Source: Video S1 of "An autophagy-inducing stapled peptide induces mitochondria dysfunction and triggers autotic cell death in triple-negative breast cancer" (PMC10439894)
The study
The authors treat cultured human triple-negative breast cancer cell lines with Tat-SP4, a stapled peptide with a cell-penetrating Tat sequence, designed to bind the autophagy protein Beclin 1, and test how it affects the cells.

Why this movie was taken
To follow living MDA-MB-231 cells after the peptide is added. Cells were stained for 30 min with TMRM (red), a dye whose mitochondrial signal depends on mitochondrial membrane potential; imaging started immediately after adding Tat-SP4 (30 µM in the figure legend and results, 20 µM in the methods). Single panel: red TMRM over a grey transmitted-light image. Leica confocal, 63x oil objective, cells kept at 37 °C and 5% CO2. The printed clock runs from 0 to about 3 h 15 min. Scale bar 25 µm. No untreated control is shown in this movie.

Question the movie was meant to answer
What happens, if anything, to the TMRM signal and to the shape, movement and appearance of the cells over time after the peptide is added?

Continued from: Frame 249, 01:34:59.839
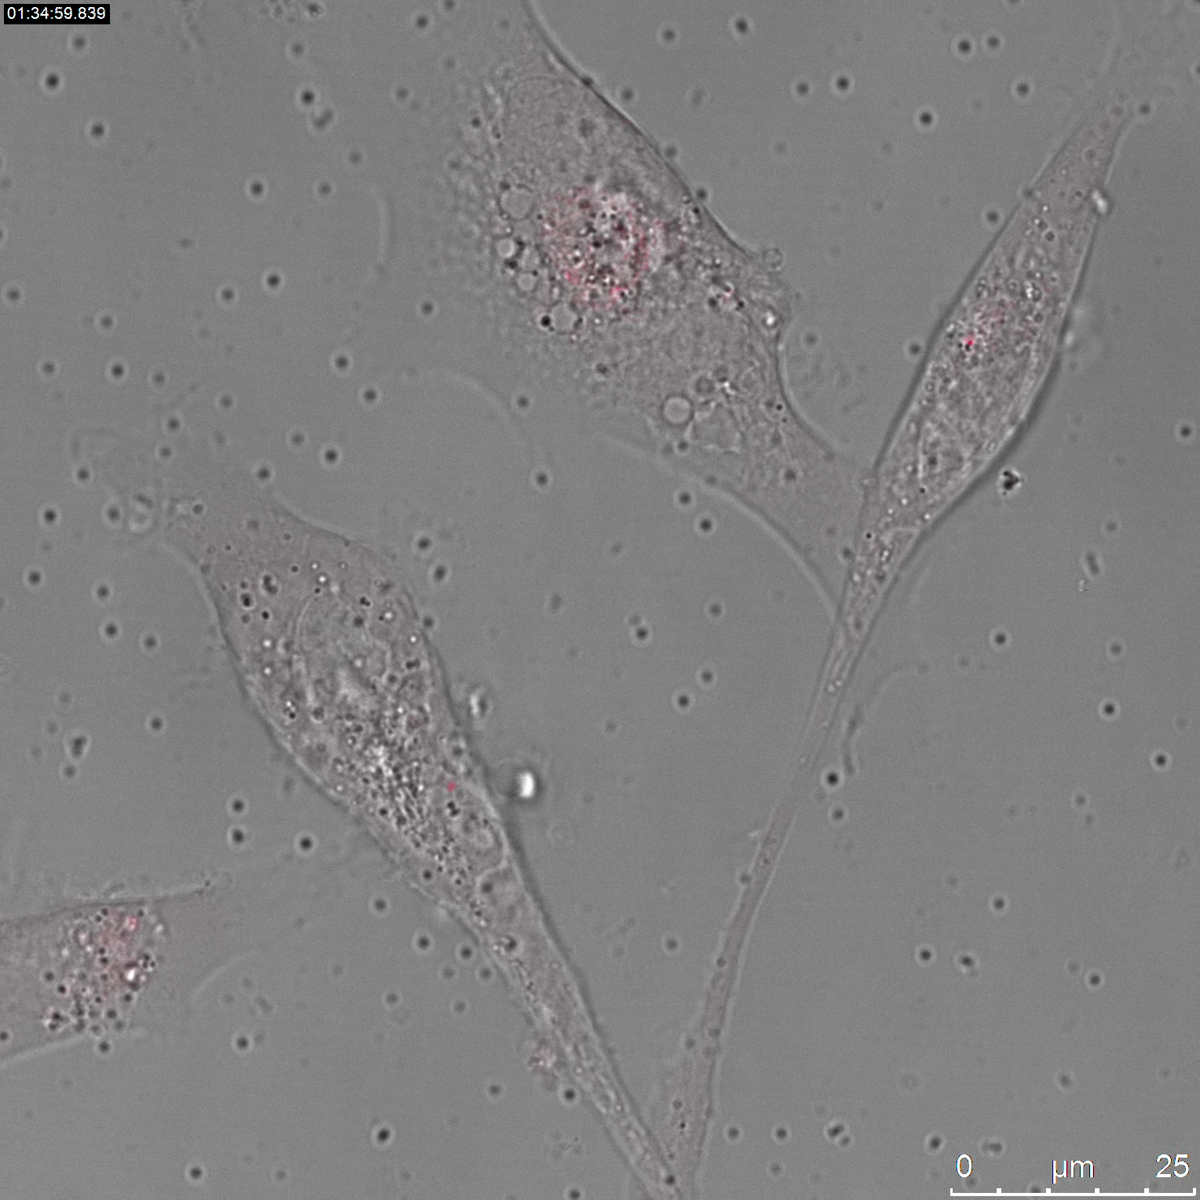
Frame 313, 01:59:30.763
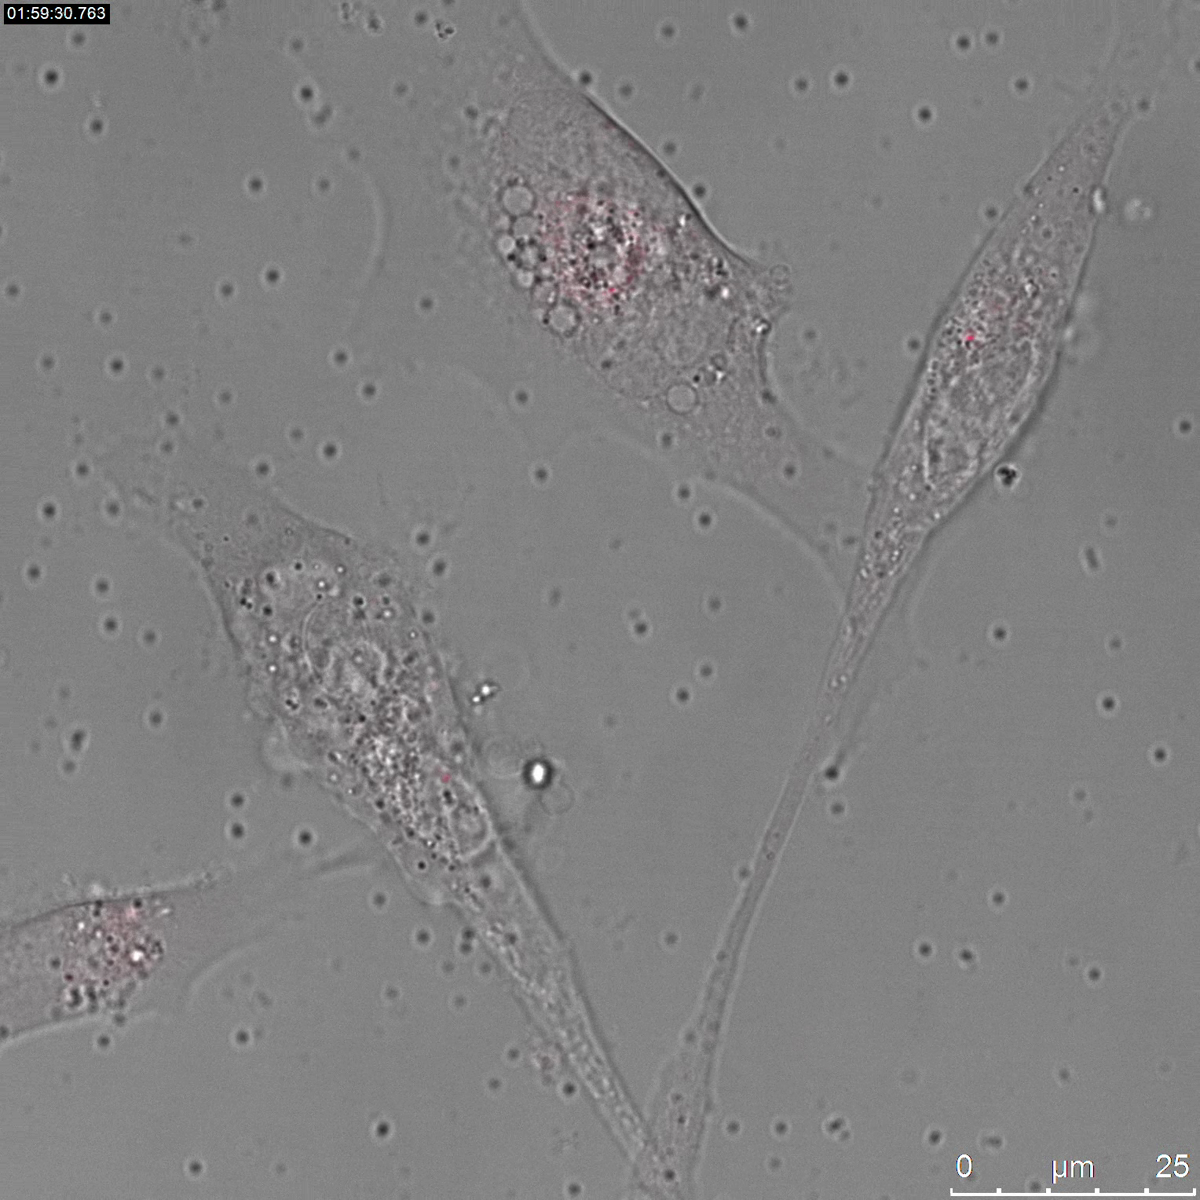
The far spindle, the first cell to lose most of its TMRM, is now losing control of its surface, and the nuclear outlines of both spindles are changing. Its smooth flank turns scalloped from about 1 h 47 min, and low, pale bulges grow out beside the perinuclear granules, while a rounded clear compartment stands out more sharply at the start of its tail. Pressure pushing membrane off a weakened actin cortex probably makes these blebs. ATP shortage, altered ion balance or direct peptide action could weaken it, and light stress remains possible. The faint round outlines persist along its other flank.

The far spindle's nucleus, earlier a faint smooth oval, gains a sharp bright rim, and a second rounded rim forms across its lower part, as if it were folding or being indented. The adjacent spindle's nuclear rim sharpens too. Nuclear membranes become convoluted early in autosis, a death that Beclin 1 peptides can trigger (PMC10120328), but compression or a small focus change could look similar.

The broad cell's vacuoles crowd beside its TMRM ring, while the irregular outline near its lamellar vacuole is lost early, favouring a membrane fold or short-lived compartment. Its concave margin retracts by another 1–2 µm. TMRM weakens modestly. A thin streak, either protrusion or retraction fibre, appears between the edge cell and far spindle. All four stay attached.

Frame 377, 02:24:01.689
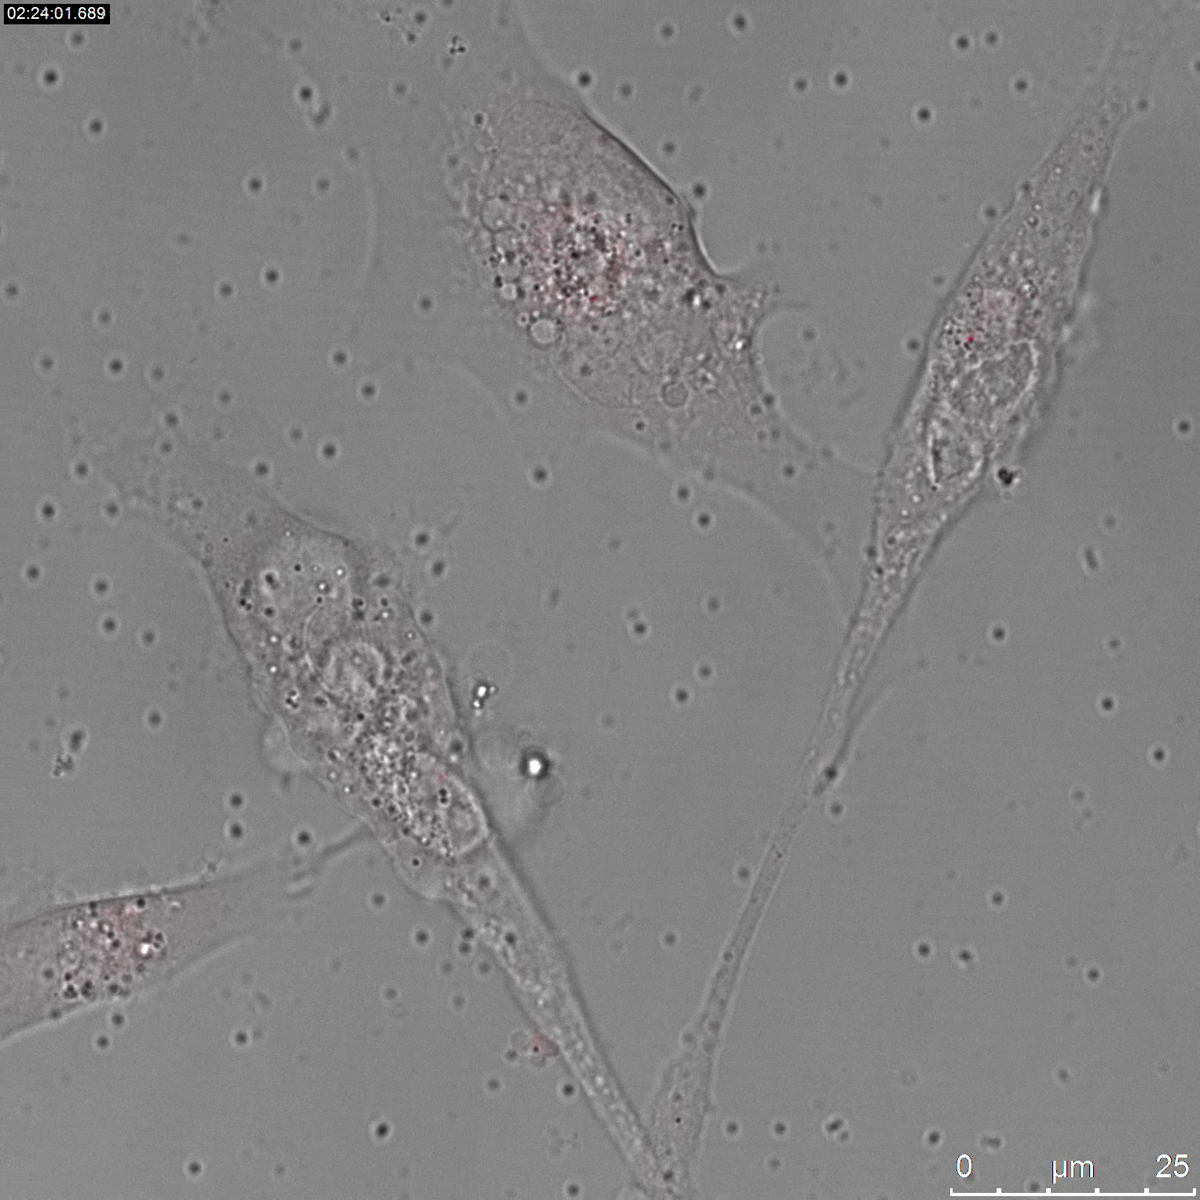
The cells keep contracting while the little TMRM they have left barely changes, so shape is now changing faster than mitochondrial potential. The broad cell's outer corner draws in by roughly 2–3 µm and its TMRM cluster shifts the same way, as actomyosin tension on failing adhesions would do; it still keeps its bridge to the adjacent spindle. Its lamellar vacuole loses contrast and a neighbour appears only briefly, so sustained vacuole growth is not supported.

The adjacent spindle begins to lose its smooth surface: its outer flank turns wavy from about 2 h 10 min, and its nucleus shows a sharper, folded rim with two lobes. The edge cell's fan collapses into a tapered tip while its TMRM largely holds. The streak toward the far spindle sharpens into a thin, beaded strand, making a retraction fibre likelier than new protrusion.

In the far spindle, the older flank bulge persists, and on the opposite flank a broad, pale bulge swells out over the tail-start compartment from about 2 h 10 min, probably a larger bleb. A clear dome about 10 µm across also rises next to its nucleus; granules lie within its outline, so thickened cytoplasm is likelier than an empty bleb. No cell detaches or visibly ruptures.

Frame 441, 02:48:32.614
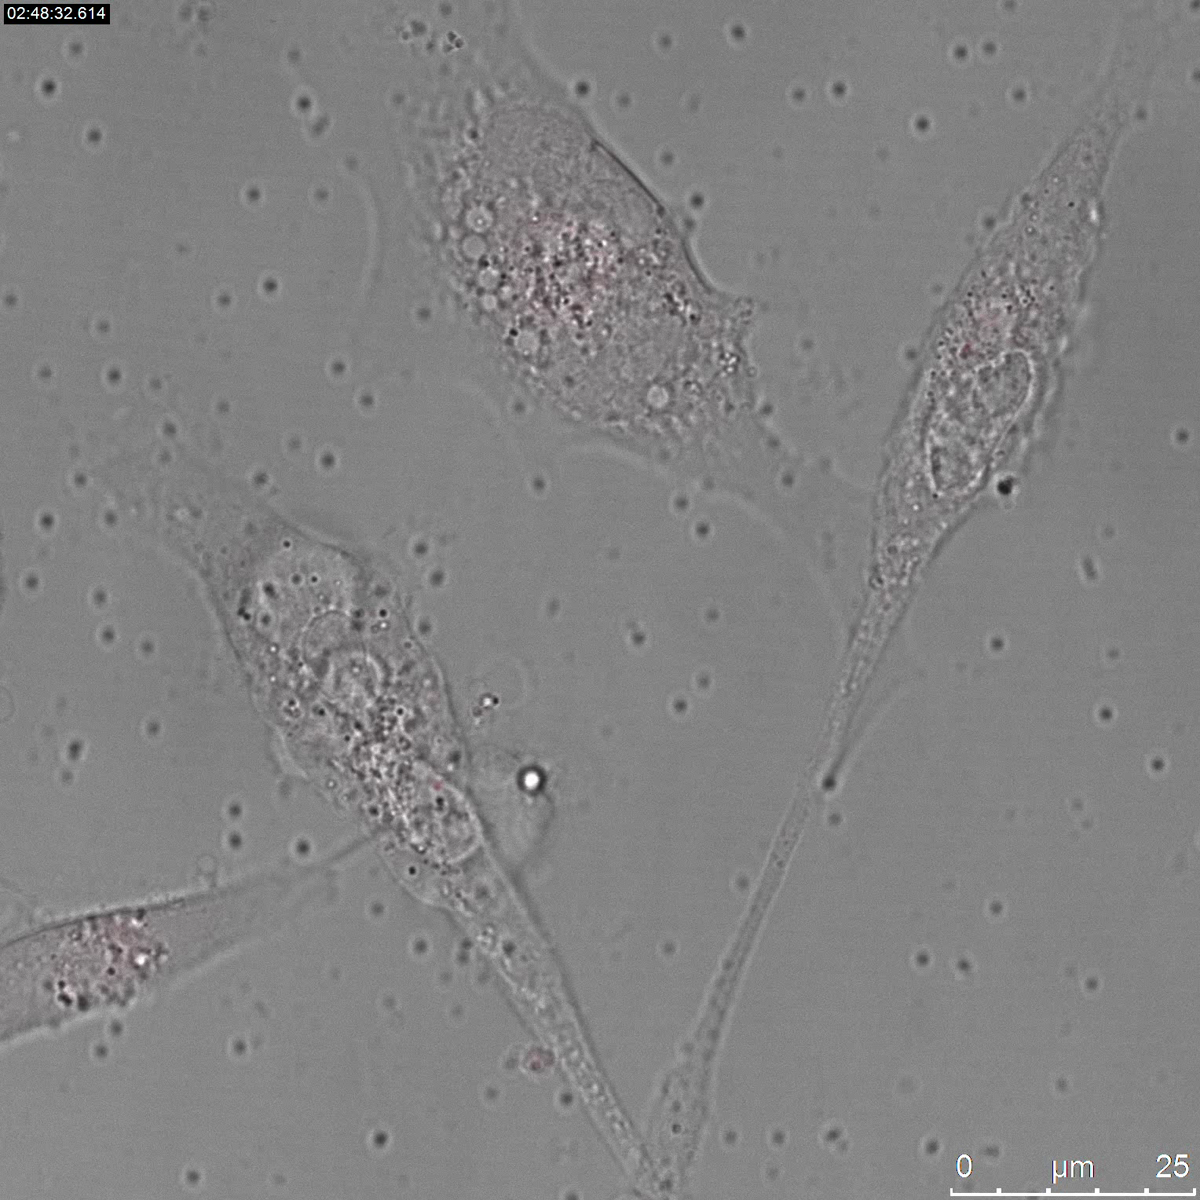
The broad cell keeps contracting and the blebs and nuclear folds persist, while the remaining TMRM falls only slightly. Its body and TMRM ring move about 2 µm away from the adjacent spindle, and the thin bridge grows fainter, as if tension is drawing cytoplasm out of it. The chain of 2–3.5 µm vacuoles along its opposite flank persists without clear growth, and the lamellar vacuole is sharp again throughout, so its earlier loss of contrast was probably focus. Stalled endosomal or lysosomal trafficking remains a plausible source. Its lower margin turns finely lumpy, perhaps from membrane slackening as the edge retracts.

The pale, smooth bulge on the far spindle's flank, roughly 8 by 12 µm, gains a clearer rim beside the tail-start compartment. It joins the flank at its lower end and holds few granules, so a thin-walled, fluid-filled bleb is likely. The older bleb on the opposite flank is smaller.

The adjacent spindle's nucleus keeps its folded, two-lobed rim, now outlined almost all round, and its flank stays wavy, so neither change was a passing focus effect. Its brightest TMRM spot dims. The strand to the edge cell persists, and no cell detaches or visibly ruptures.

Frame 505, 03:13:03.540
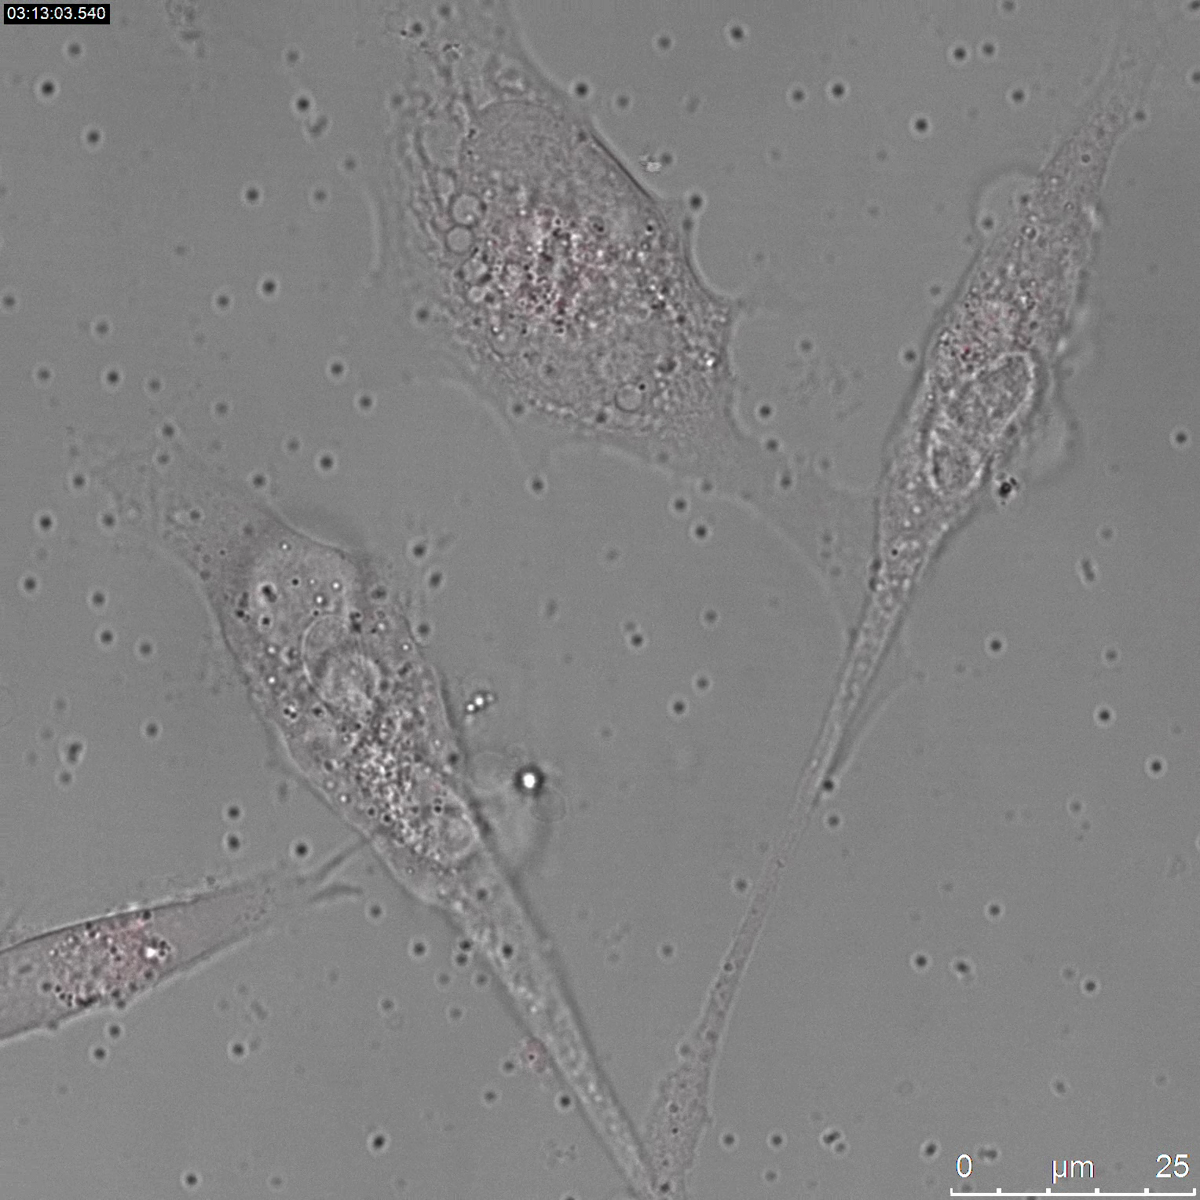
The adjacent spindle now joins the far spindle in forming large blebs, although it had held its TMRM longer. A low swelling on its upper flank, visible by about 3 h, grows over some 12 minutes into a smooth, pale hemisphere about 7 µm wide, and a second bulge forms lower on the opposite flank. The upper one is continuous with the flank at both ends and free of granules, so it is almost certainly a bleb, where pressure lifts membrane off a weakened cortex. The faint TMRM cluster barely changes, so blebbing here does not require a fresh fall in mitochondrial potential.

The broad cell moves another 2–3 µm away from that spindle, carrying its vacuoles along. Its corner pulls in, leaving pointed membrane strands, as tension against remaining adhesions would do. Vacuoles persist at 2–3.5 µm, and from about 2 h 55 min irregular, pale compartments up to about 5 µm across open along its far margin; these could be blebs, swollen vacuoles or membrane folds. TMRM weakens slightly.

The strand beyond the edge cell's tip thickens and looks forked, probably by uneven retraction, while its TMRM largely persists. The far spindle's last spot is barely visible, but its older flank bulge flattens, so blebbing is partly reversible. After more than three hours, all four cells remain attached without visible rupture; without a control, peptide and light stress stay unseparated.

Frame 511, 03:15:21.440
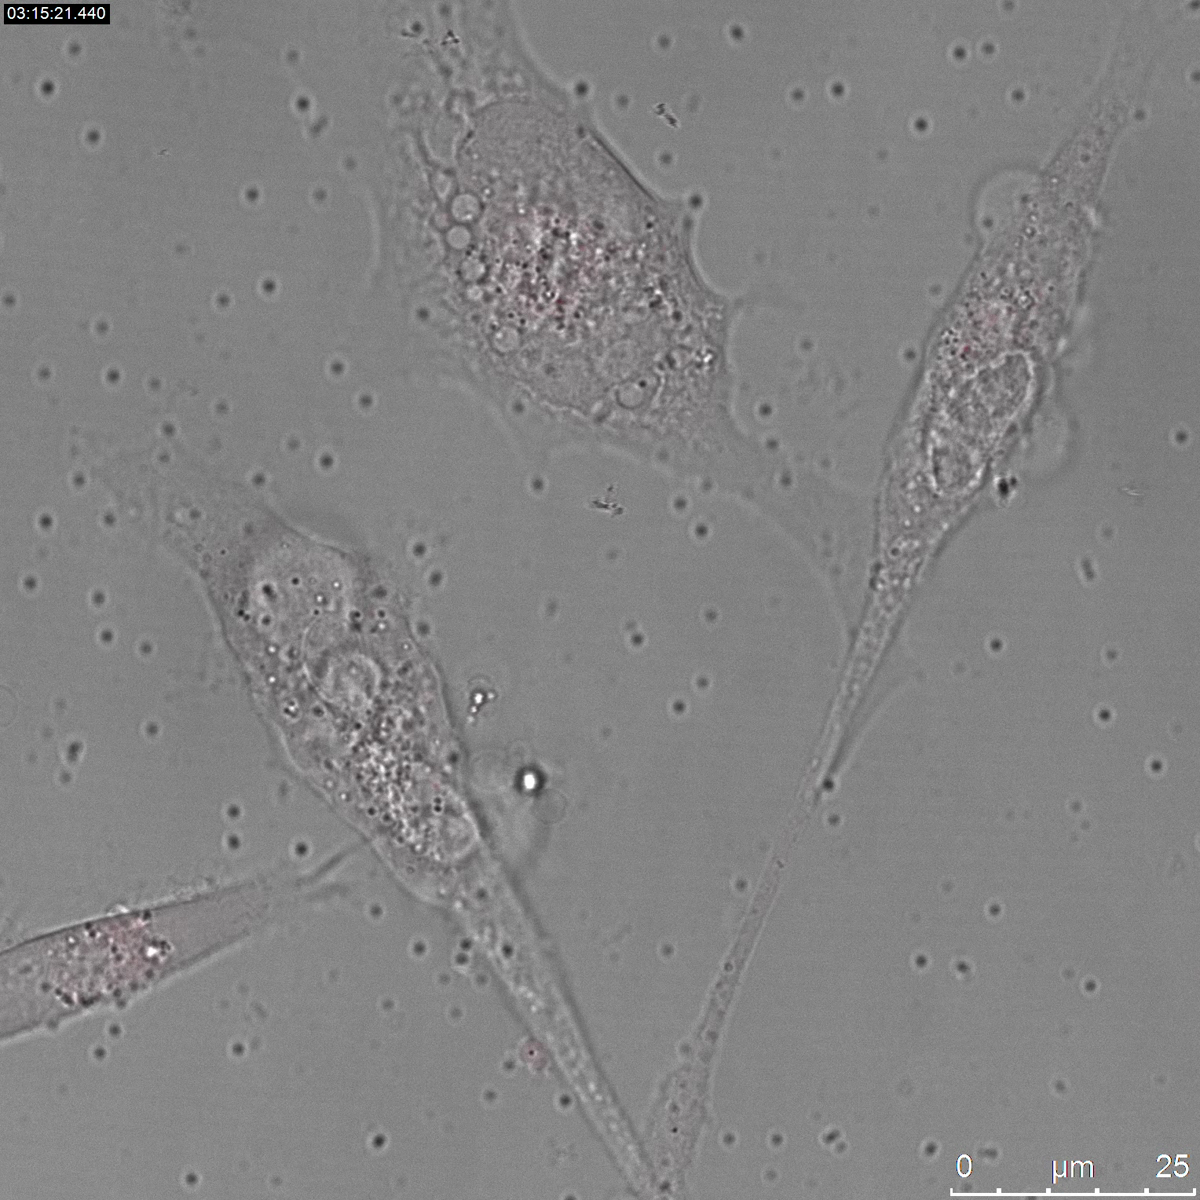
The cells hold their late, weakened state through these last two minutes. TMRM stays weak but steady in the broad and edge cells and near the adjacent spindle's nucleus, so residual mitochondrial potential is not collapsing further, and the far spindle does not regain its signal.

The adjacent spindle's upper flank bleb keeps its smooth, rounded outline and widens by no more than about half a micrometre, while the lower one persists. Pressure holding membrane off a cortex that has not re-formed would do this. The broad cell's 2–3.5 µm vacuoles look sharper and the pale compartments along its far margin remain; a focus shift is likelier than new vacuole formation in so short a time. Its margins and bridge barely move, and the forked strand beyond the edge cell becomes less distinct.

The movie therefore ends with contraction, vacuolation and blebbing in cells that remain attached, without visible rupture. It does not show whether they recover or die; cells undergoing autosis can also stay attached (PMC9913477), so adhesion alone does not show that they are viable.

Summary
MDA-MB-231 cells stay spread by balancing actin protrusion and adhesion against actomyosin tension, while respiration maintains the potential that holds TMRM in mitochondria. At first, filamentous, polarised mitochondria cluster beside the nuclei, and for about half an hour edges ruffle and the edge cell spreads a fan. The cells then lose TMRM one after another. The far spindle goes first, from about four-fifths of its starting signal at 8 min to a tenth at 21 min, regaining only about a quarter by 24.5 min. The edge cell falls between 32 and 46 min as its fan withdraws, and the adjacent spindle drops below a fifth at 35–40 min. The broad cell fades last, mainly from 54 to 70 min, and shows 2–3.5 µm vacuoles well before that. Nuclear rims sharpen and fold in both spindles from about 1 h 40 min. The far spindle blebs from about 1 h 47 min; the adjacent spindle turns wavy from about 2 h 10 min and forms large blebs from about 3 h, as the broad cell contracts. A weakened cortex could explain these blebs. All four cells followed remain attached, without visible rupture.

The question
The movie answers this partly. TMRM falls strongly but at a different time in each cell: at 46 min it is near 70% of the start in the broad cell but under 20% in both spindles, and at the end it is a few per cent in these three and faint in the edge cell. Early protrusion gives way to retraction, with vacuoles plain by 46 min, flank blebs at 2 h and larger ones by 3 h 15 min. The shape changes are clear. The staggered falls argue against uniform bleaching as the whole cause, so depolarisation is plausible, but bleaching, dye loss and focus drift also lower TMRM, especially in the late shared fading. Without a control, nothing can be assigned firmly to the peptide, and with four cells and no viability marker the movie does not show death.

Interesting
1. The broad cell's vacuoles are visible before its TMRM falls much; the lamellar one, seen clearly by 11 min, stays near 3 µm for two hours rather than swelling. They may be endosomes, lysosomes or macropinosomes, perhaps from disturbed Beclin 1–VPS34 trafficking or from peptide uptake, which in lung cancer cells depends on macropinocytosis (PMC12736451). I am confident they are real and persistent, but unsure of their origin. Rab5, Rab7 and LAMP1 reporters, fluid-phase dextran, amiloride, and a Beclin 1 knockout or non-binding peptide would test this.

2. Each cell loses TMRM on its own schedule, and the far spindle briefly regains a little, hours before the adjacent spindle blebs. Cells may differ in peptide uptake or respiratory reserve. The cell differences are fairly secure; the small recovery is less so because of focus. Labelled peptide, z-stacks, a potential-independent mitochondrial marker and an FCCP endpoint would help.

3. Large, pale blebs swell slowly on cells that stay attached, and both spindle nuclei gain bright, folded rims. In autosis, induced elsewhere by Beclin 1 peptides, nuclear membranes become convoluted and the perinuclear space later balloons (PMC10120328), while cells stay attached (PMC9913477). That makes autosis a candidate here, but transmitted light cannot resolve the nuclear membranes, and such blebs can be reversible. Membrane, lamin and actin labels, propidium iodide, caspase reporters, a Na⁺/K⁺-ATPase inhibitor and electron microscopy would separate these possibilities.

